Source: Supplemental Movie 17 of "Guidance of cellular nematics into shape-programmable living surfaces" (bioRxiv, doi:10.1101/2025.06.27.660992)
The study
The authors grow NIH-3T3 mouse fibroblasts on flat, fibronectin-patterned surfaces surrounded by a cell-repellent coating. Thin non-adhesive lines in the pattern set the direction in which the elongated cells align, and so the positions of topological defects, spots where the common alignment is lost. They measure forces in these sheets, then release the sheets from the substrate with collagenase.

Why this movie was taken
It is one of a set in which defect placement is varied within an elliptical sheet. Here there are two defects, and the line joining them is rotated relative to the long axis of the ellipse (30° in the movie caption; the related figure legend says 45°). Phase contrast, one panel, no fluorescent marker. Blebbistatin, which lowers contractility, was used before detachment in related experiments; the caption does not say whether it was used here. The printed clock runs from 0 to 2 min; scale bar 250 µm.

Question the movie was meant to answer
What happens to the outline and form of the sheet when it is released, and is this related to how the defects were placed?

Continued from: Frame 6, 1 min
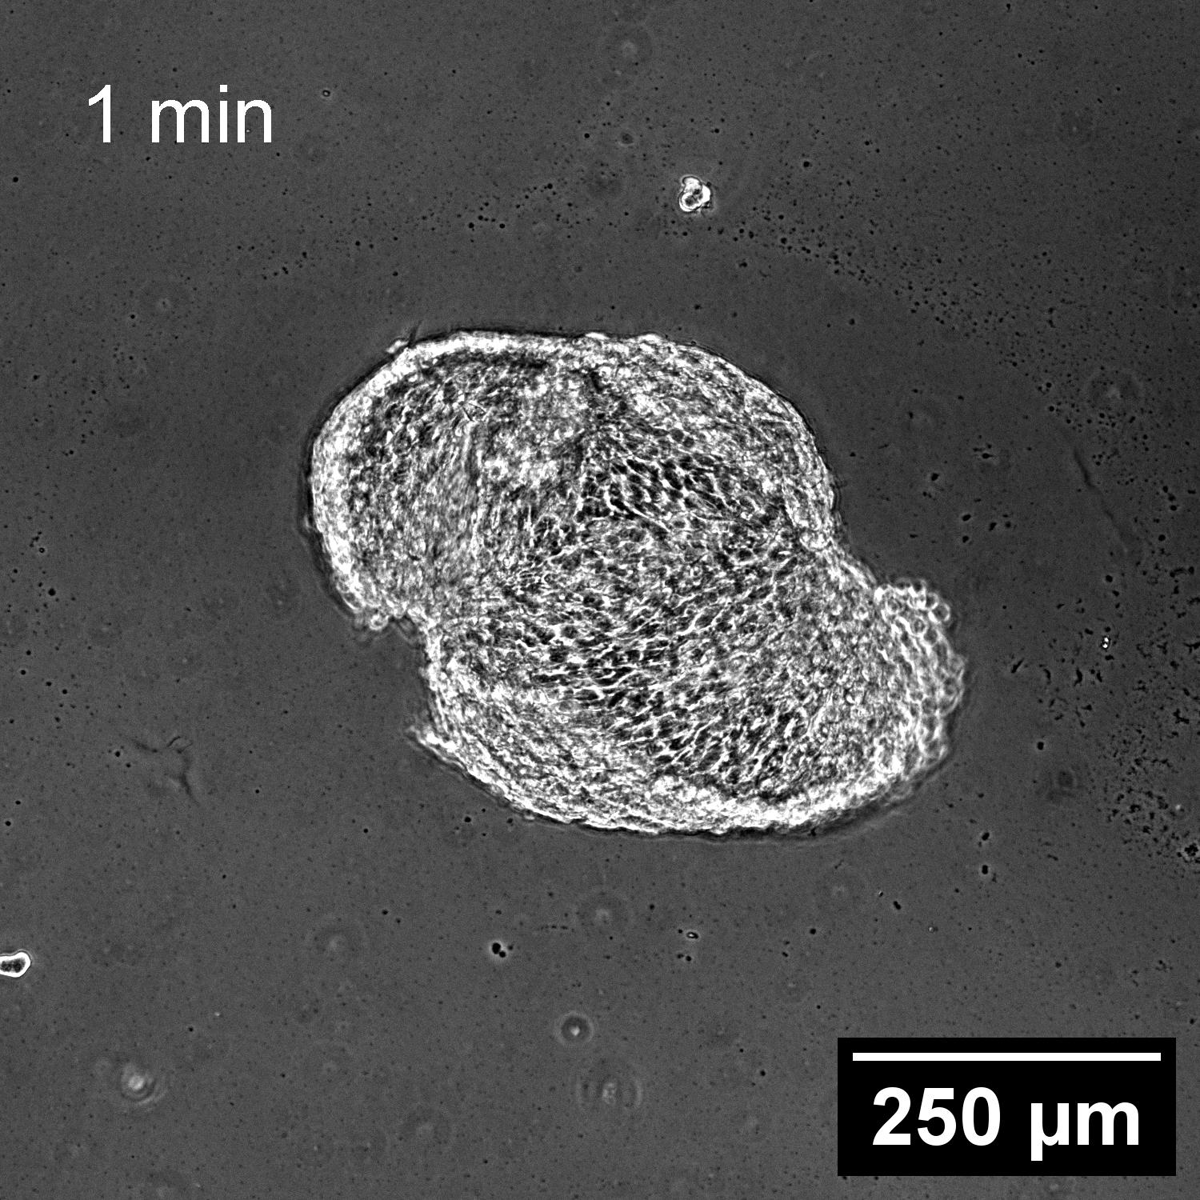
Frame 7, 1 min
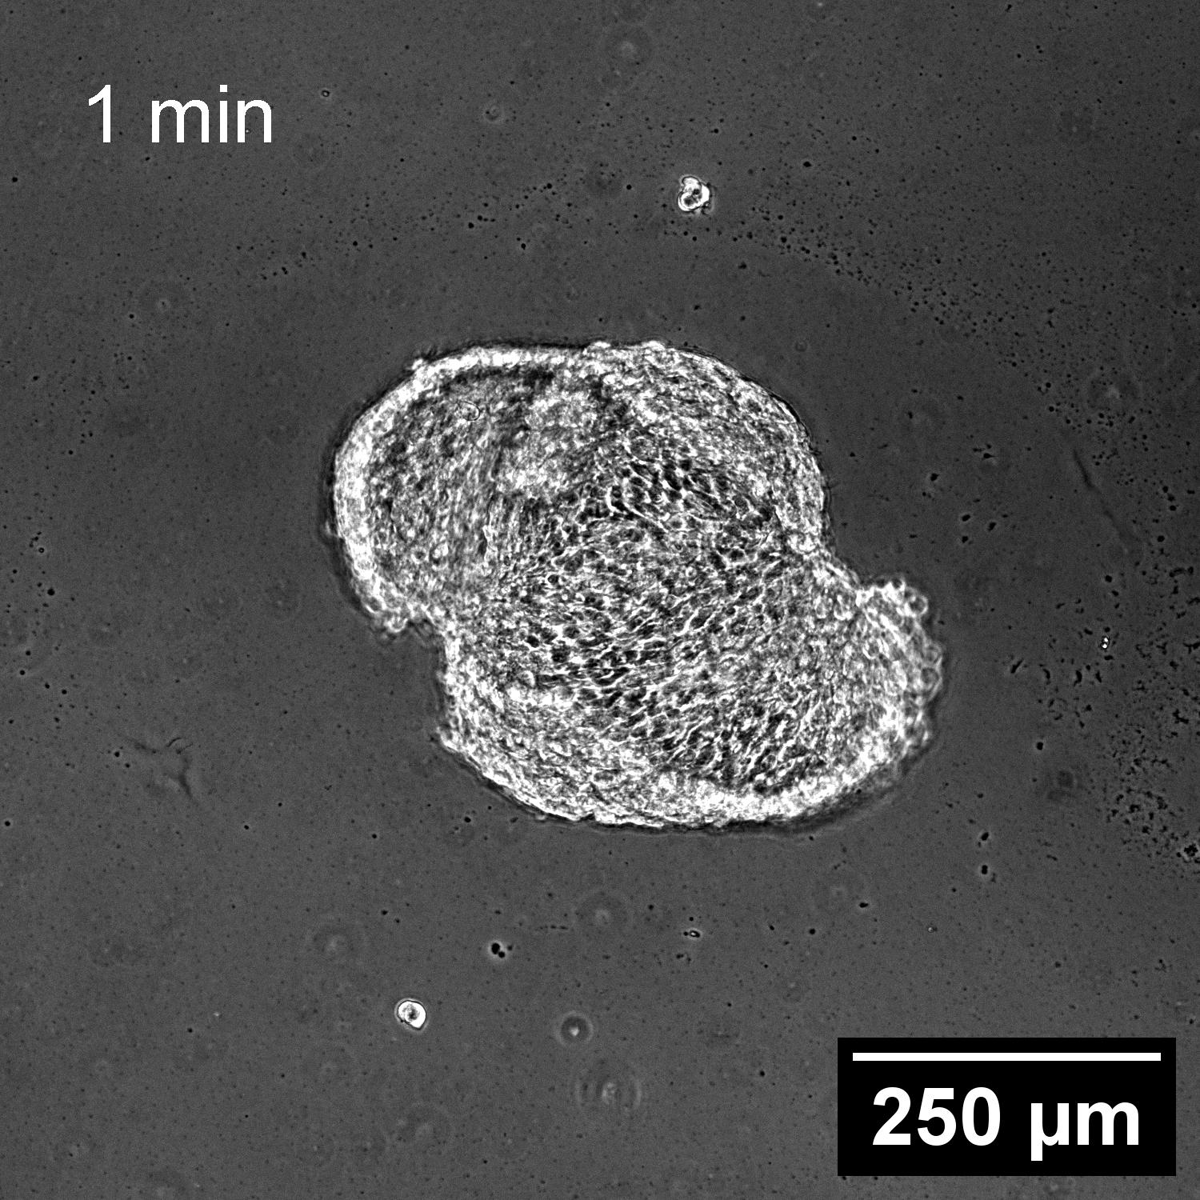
The freed sheet is still contracting, only slightly more slowly, and its folded flanks rather than the defect line now set the direction. The notch-to-notch distance falls about 25 µm, to roughly 325 µm (about 7%), and the lobe-to-lobe diagonal shortens by the same 7%, but height drops only about 4% and the distance between the upper-right and lower-left flanks only about 2%. Shortening is thus equal along the defect line and along the lobes, and is small only across the overlapping bands. The rolled rims have probably stiffened the sheet there, or have already taken up the slack; a residual pull along the cell rows may still contribute but is no longer needed to explain the bias.

The left and right margins each move inward about 20 µm, as expected for contraction rather than drift. The old spike is now little more than a corner of the margin. Shadows have spread across the upper-left lobe beside the rounded-cell clump, probably from deeper buckling or thickening. Rows and notches persist, though the three-armed junction is harder to trace. Continued shortening still fits either slow viscoelastic recoil or active myosin.

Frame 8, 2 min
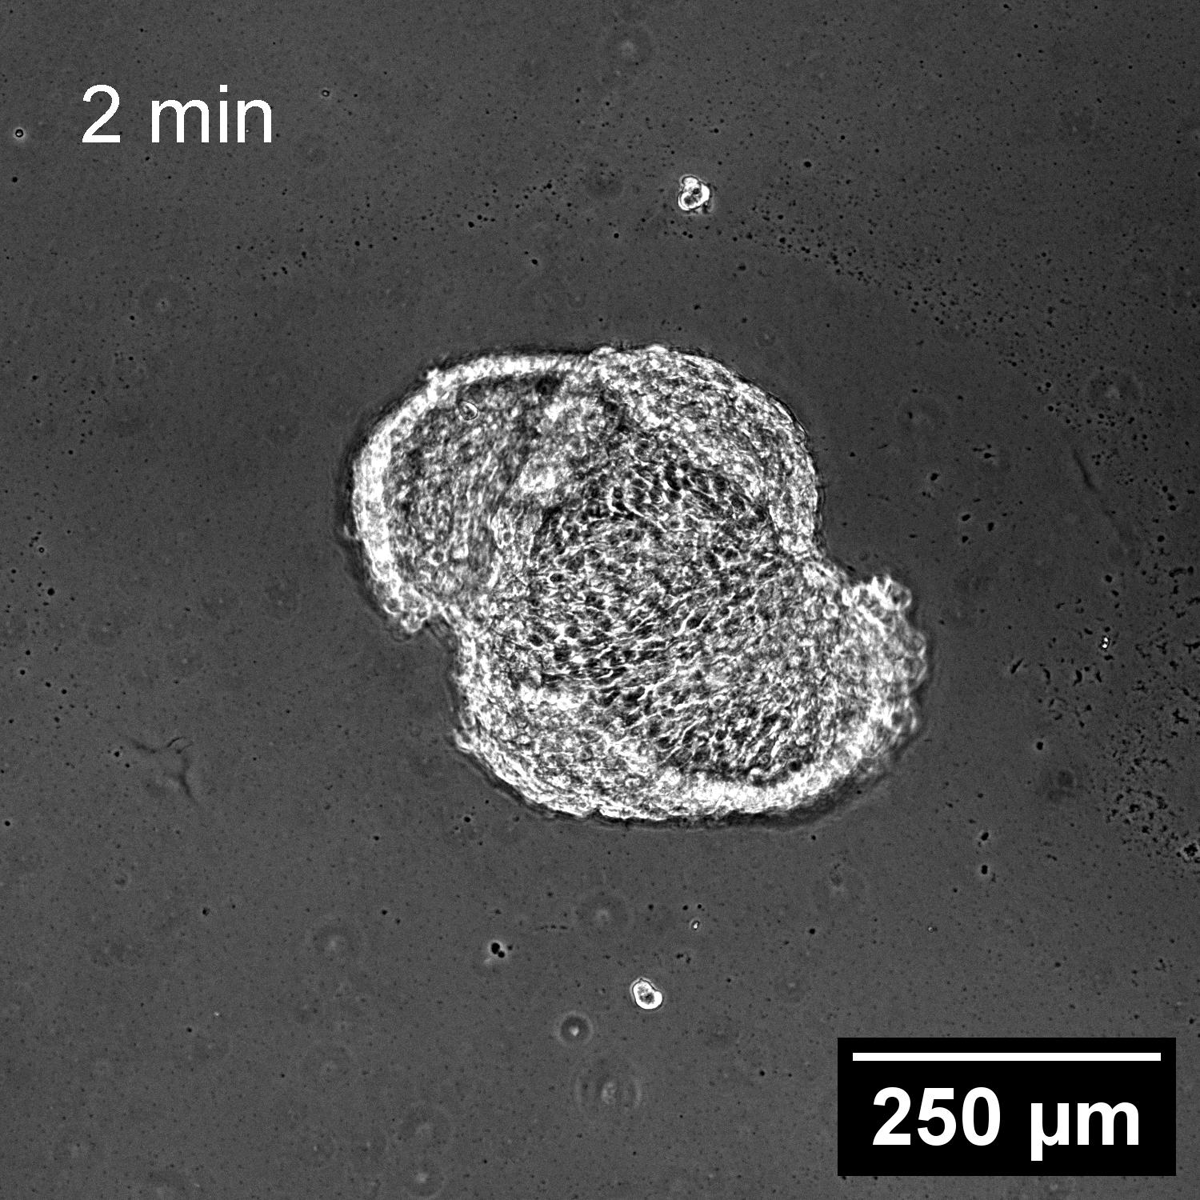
The freed sheet is still contracting, ever more slowly, and its curled rims are settling into a folded form. The notch-to-notch distance falls another 15-20 µm, to roughly 310 µm (about 5-6%), and the lobe-to-lobe diagonal shortens by a similar 5-6%, while height and the distance between the two folded flanks drop only about 2%. Left and right margins both move inward, so this is contraction rather than drift. The defect line is thus no longer singled out; the rolled flanks, resisting in-plane compression, probably limit the loss of height while the rest of the sheet still shortens.

The upper-left lobe is separating more clearly from the central cells: its inner border has sharpened into a curved crease, and its cells are blurred while the central ones stay in focus. It is probably bulging or cupping out of plane. Overlapping bands on the upper-right and lower-left flanks, between two rimmed lobes, give the sheet a roughly two-fold, skewed form that echoes the paired defects. This supports defect placement guiding the shape, although the uneven release may have contributed. Active pull and slow viscoelastic recoil remain indistinguishable.

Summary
Fibroblasts pull mainly along their long axes, and fibronectin adhesions let the sheet hold this tension while flat. Collagenase weakens that anchorage, so the tension can reshape the tissue. At 0 min the sheet was a smooth ellipse, about 870 by 590 µm, with cell rows converging on two +1/2 defects just inside opposite ends of the margin. Before 1 min, these ends drew inward and notched while the lower-right margin lagged, and a taut spike marked a surviving anchor. The sheet shortened mostly along the defect line, so its longest axis swung away to the other side. The spike then let go, the rims curled, and the rounded-cell clump was carried inside the margin. From 1 to 2 min contraction slowed and folds deepened; shortening became equal along the defect line and along the lobes, and small only across the folded flanks. When the clock first read 2 min the outline was about 470 by 390 µm, and the distance between convergence sites had fallen about 60%, from 750 to 310 µm, but height only about a third. Two further frames show slower shrinkage, to about 425 by 375 µm. Persistent notches and cell rows suggest that cells shortened and thickened together rather than exchanging neighbours. Stored recoil and continuing myosin activity could both contribute.

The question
The movie answers largely yes. The released ellipse became a smaller, probably thicker, folded sheet with two rimmed lobes and two opposed notches, longest across the line joining the notches. Shrinkage by 2 min was greatest (about 50-54%) 10-40° from the original long axis, on the side to which the defect line tilts, and least (about 33%) near the perpendicular. Companion sheets agree on direction: with defects along the long axis (Movie 15) early shortening was greatest that way, about 37% against 13% across; with defects rotated 90° (Movie 19) the short axis shortened most, 29% against 23%, and a notch formed near one defect. Independent work on NIH-3T3 sheets also found more contraction along the cells than across them (70% against 49%; PMC13274700). Limits remain: each placement is one sheet, detachment was uneven, and curling hides area. The two defects also lie on a line tilted only about 18°, less than either stated angle, so the cells did not follow the nominal placement exactly. The three-dimensional form cannot be read from phase contrast.

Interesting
1. The rims rolled, carrying the clump inward and forming overlapping bands on opposite flanks. Rolling is likely; its cause is a guess. The two faces may differ in contractility or matrix, but detached NIH-3T3 sheets elsewhere bent both ways within one sheet, which argues against a built-in difference (PMC13274700). In-plane alignment alone may suffice: the study's simulation of this placement (Movie 18) also lifts the rim into a skewed cup. Confocal stacks with phospho-myosin and fibronectin staining, or cuts releasing small strips, would test it.

2. An unplanned pair, a three-armed -1/2 junction and a +1/2 partner about 65 µm away, lay off centre at 0 min and was still traceable at 1 min, when a dark crease appeared beside it. It may guide buckling, but the clump, which rolled onto the same place, could do so instead. Confidence is low to moderate. Mapping orientation before release in many sheets, with and without clumps, would separate these.

3. Contraction continued after the last obvious anchor had gone, with central cells becoming shorter and more crowded. This could be slow viscoelastic recoil, active myosin or both. In similar sheets, a Rho-kinase inhibitor and actin drugs given before peeling did not stop shrinkage (PMC13274700), so stored recoil probably matters, but that does not exclude myosin here. Acute myosin inhibition just after detachment, with cell tracking, would distinguish them.

